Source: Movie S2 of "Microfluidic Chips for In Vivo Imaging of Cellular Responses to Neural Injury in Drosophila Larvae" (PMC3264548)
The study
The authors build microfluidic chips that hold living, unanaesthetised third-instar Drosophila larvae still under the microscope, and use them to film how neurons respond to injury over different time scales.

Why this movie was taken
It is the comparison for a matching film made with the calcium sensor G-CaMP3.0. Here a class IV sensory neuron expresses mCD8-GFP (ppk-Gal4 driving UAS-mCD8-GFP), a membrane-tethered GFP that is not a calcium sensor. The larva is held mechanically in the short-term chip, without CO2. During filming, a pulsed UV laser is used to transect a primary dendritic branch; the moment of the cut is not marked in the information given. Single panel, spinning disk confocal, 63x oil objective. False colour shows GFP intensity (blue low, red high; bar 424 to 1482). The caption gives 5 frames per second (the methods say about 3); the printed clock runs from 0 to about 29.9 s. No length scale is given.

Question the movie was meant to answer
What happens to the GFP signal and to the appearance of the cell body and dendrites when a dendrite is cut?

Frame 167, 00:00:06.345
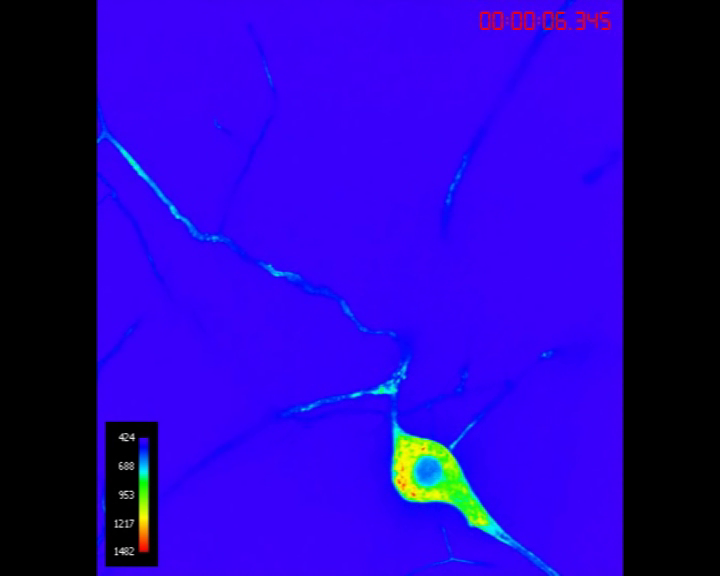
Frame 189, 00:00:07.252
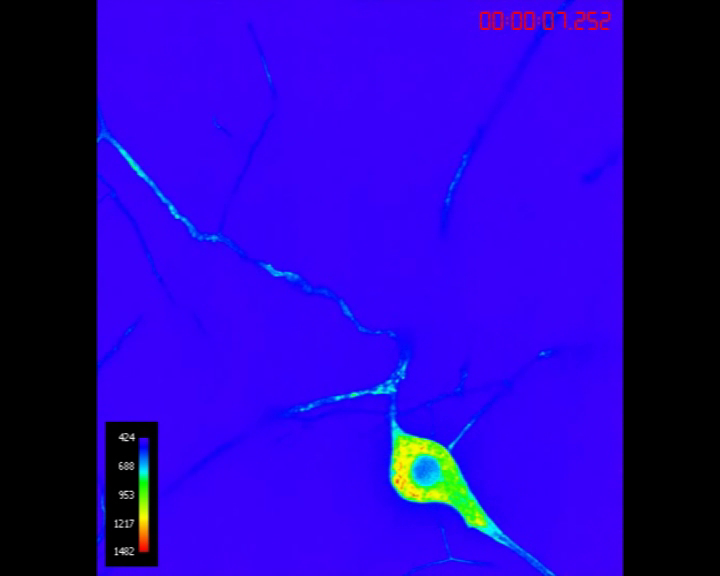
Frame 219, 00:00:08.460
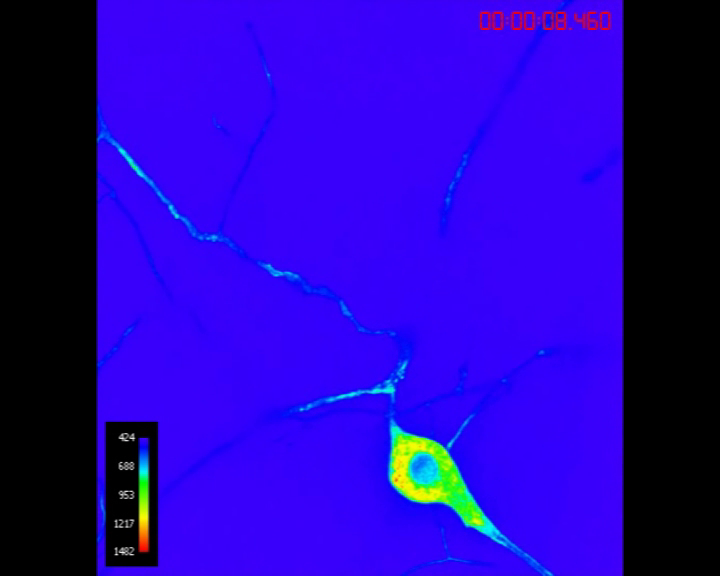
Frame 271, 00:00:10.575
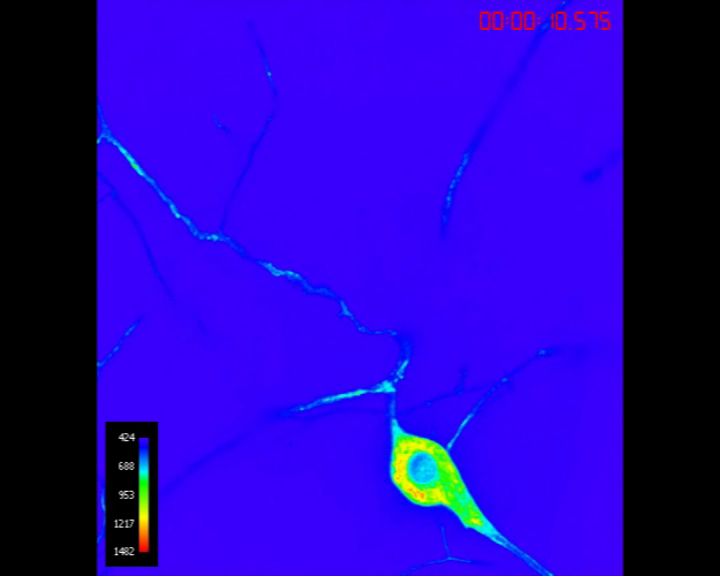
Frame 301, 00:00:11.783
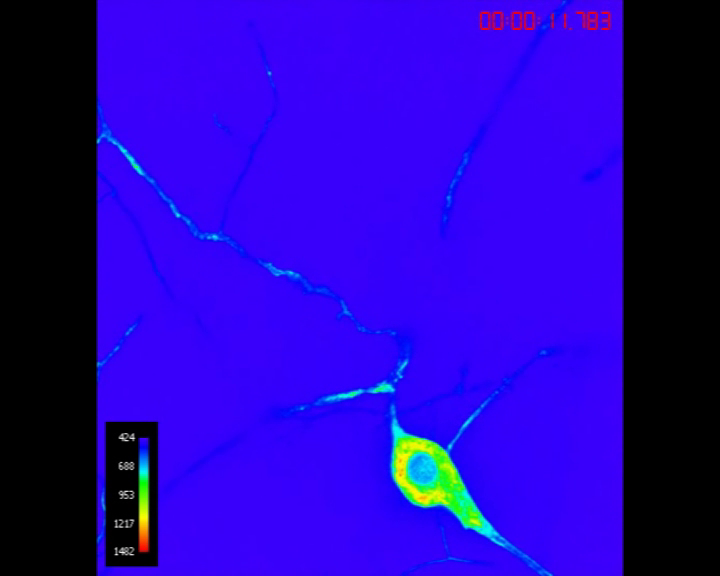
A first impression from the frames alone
Bright membrane moves from the injured base into an uncut sister branch, in at least two episodes. Seen: from about 6 s, mCD8-GFP spots leave the lower fork and advance along the side dendrite past marks that stay put. The fork flares again near 11 to 12 s, another bright front follows, and the fork dims as the branch gains signal. Known: mCD8-GFP labels plasma and internal membranes, so visible travel means moving membrane, organelles or folds, not calcium. Inference: contents of the damaged base could be pushed out by the contraction, carried by motors, or diverted into the nearest intact branch. The episodes hint at pulsed delivery. A tilt explains brightening but not travel past fixed marks. Dendrites at the field's edge on the same side also brighten, so tilt probably adds to the gain.

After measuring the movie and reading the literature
In one neuron, membrane streams into uncut dendrite
In the one fly skin neuron filmed with this membrane marker, bright material moved from the cell body side, past the stump of a laser-cut dendrite and into one uncut branch for about nine seconds, but whether the cut caused it was not tested.

This is one neuron and one cut, with no sham pulse and no second mCD8-GFP cell, so what follows is a well-resolved event of untested cause.

The first reader saw real travel. With one image kept per true time point and the false colour inverted, kymographs of the uncut side branch show 3-4 slanted tracks leaving the fork from about 4.5-5 s, some 1.5 s after the pulse at 3.3 s. They slow and end around x=325-345, while a mark at x=300 stays put. A later front, at 9.5-12.5 s, feeds a bulge that persists.

The source appears different from the one proposed. The neck joining soma to fork carries at least six streaks towards the fork between 4.5 and 15 s. A directional score is 0.75 in the neck and 0.53 in the branch, beyond all 1,000 frame shuffles; the stump gives 0.01 and two other dendrites about zero. The distal cut piece also passed, at 0.15, probably by sliding, so 3 of 7 processes passed and 2 of 7 show streaks. Against a soma source, two of four neck delay windows had the wrong sign, and soma signal stayed flat until 8.5 s. The stump and fork did lose signal, and the stump test could miss weak flow. Some early material probably came from the fork itself.

Mechanism is open. The soma sits closer to the fork during the travel (81-87 px) and returns to 102 px by 16.9 s; branch travel is gone by 13.9 s. That overlap favours mechanical drive, but the soma moved before the streaks began, its area hardly changed, and landmark distances shifted by 1-5%. Motor transport fits the discrete spots, and the approximate speed does not exclude it. I put mechanics at 40% and motors at 30%.

Focus is the main artefact. The pulse shifted the plane, the neck was blurred beforehand, edge dendrites brighten and the neck fades later. Absence of flow before the cut is therefore not shown. Movie S1 shows no such streaks in six seconds (0 of 1), but with a soluble sensor.

The source caption mentions membranous movement in the cell body; Figure 2A shows the bright branch at 13 s without comment. Figure S3, a neuron map, was not opened. Ten searches found no report of this travel. Fast z-stacks with membrane, ER and cytosolic markers, sham pulses and motor inhibition would decide.

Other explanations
1. Motor-driven organelle transport out of the soma (about 30%). For: discrete spots, one direction, flat soma sum and area. If the Figure 2A bar is 10 um (length not in its legend), 15-20 px/s is about 3-4 um/s, inside the 0.1-5 um/s the paper quotes for axons. Against: grouped stop near the soma's return; bulk accumulation. Untested.
2. Injured base or fork as main source, the first reader's reading (about 15%). For: stump box loses about 74k and fork about 15k while the branch gains about 50k; spots already in the fork probably supply the first front. Against: stump directional score 0.01, although that segment is short and dominated by a static change at 4.2-9 s (score 0.64 outward, 0.63 inward), so weak flow there could be missed; streaks enter from the soma side.
3. Focus or tilt sweep as whole explanation (about 10%). For: field shift at the cut, edge brightening, neck fading. Against: repeated tracks pass between marks that stay put; the upper-left dendrite shows straight vertical tracks.
4. Sliding or folding of the branch (about 5%). Against: fork and x=300 mark stay nearly fixed while spots travel up to about 55 px between them.

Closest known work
Nearest: PMC3264548 (source, opened): reports membranous movement inside the soma of this preparation. Left as new: travel along the neck into one uncut branch, in one cell.
PMC8390926 (opened in passages): focal laser lesions of class IV neurons; passages returned concern calcium, not moving membrane.
PMC11580022 (opened in passages): membrane tension spreads within seconds in retinal bipolar terminals, also fast in soma; isolated cells, tethers, no injury.
PMC9856751 (opened in passages): pupal tissue movement displaces and tears class IV dendrites; no intracellular flow in passages returned.
PMC8205063: abstract read in the search; the speed search inside found no match. Motor-driven Golgi outposts in larvae.
Abstracts only: PMC6028532, PMC4450295, PMC7190353; no acute injury flow.

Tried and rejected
Peak linking and path tracing of single branch spots jumped between tracks, so speeds are read by eye. Neck delays disagreed in sign in two of four windows, which I attribute to successive streaks aliasing but did not prove; no neck speed is claimed. Checks carry times about 0.3 s late; corrected from a check. Signal conservation rejected: values are clipped and focus changes. The side-mark template drifts between 12.7 and 18 s as the nearby bulge changes. 'Two episodes' was not kept: two broad branch waves are visible, but the neck shows at least six streaks. Frame shuffling tests time order only, not focus change. S1 was tested and is not decisive.

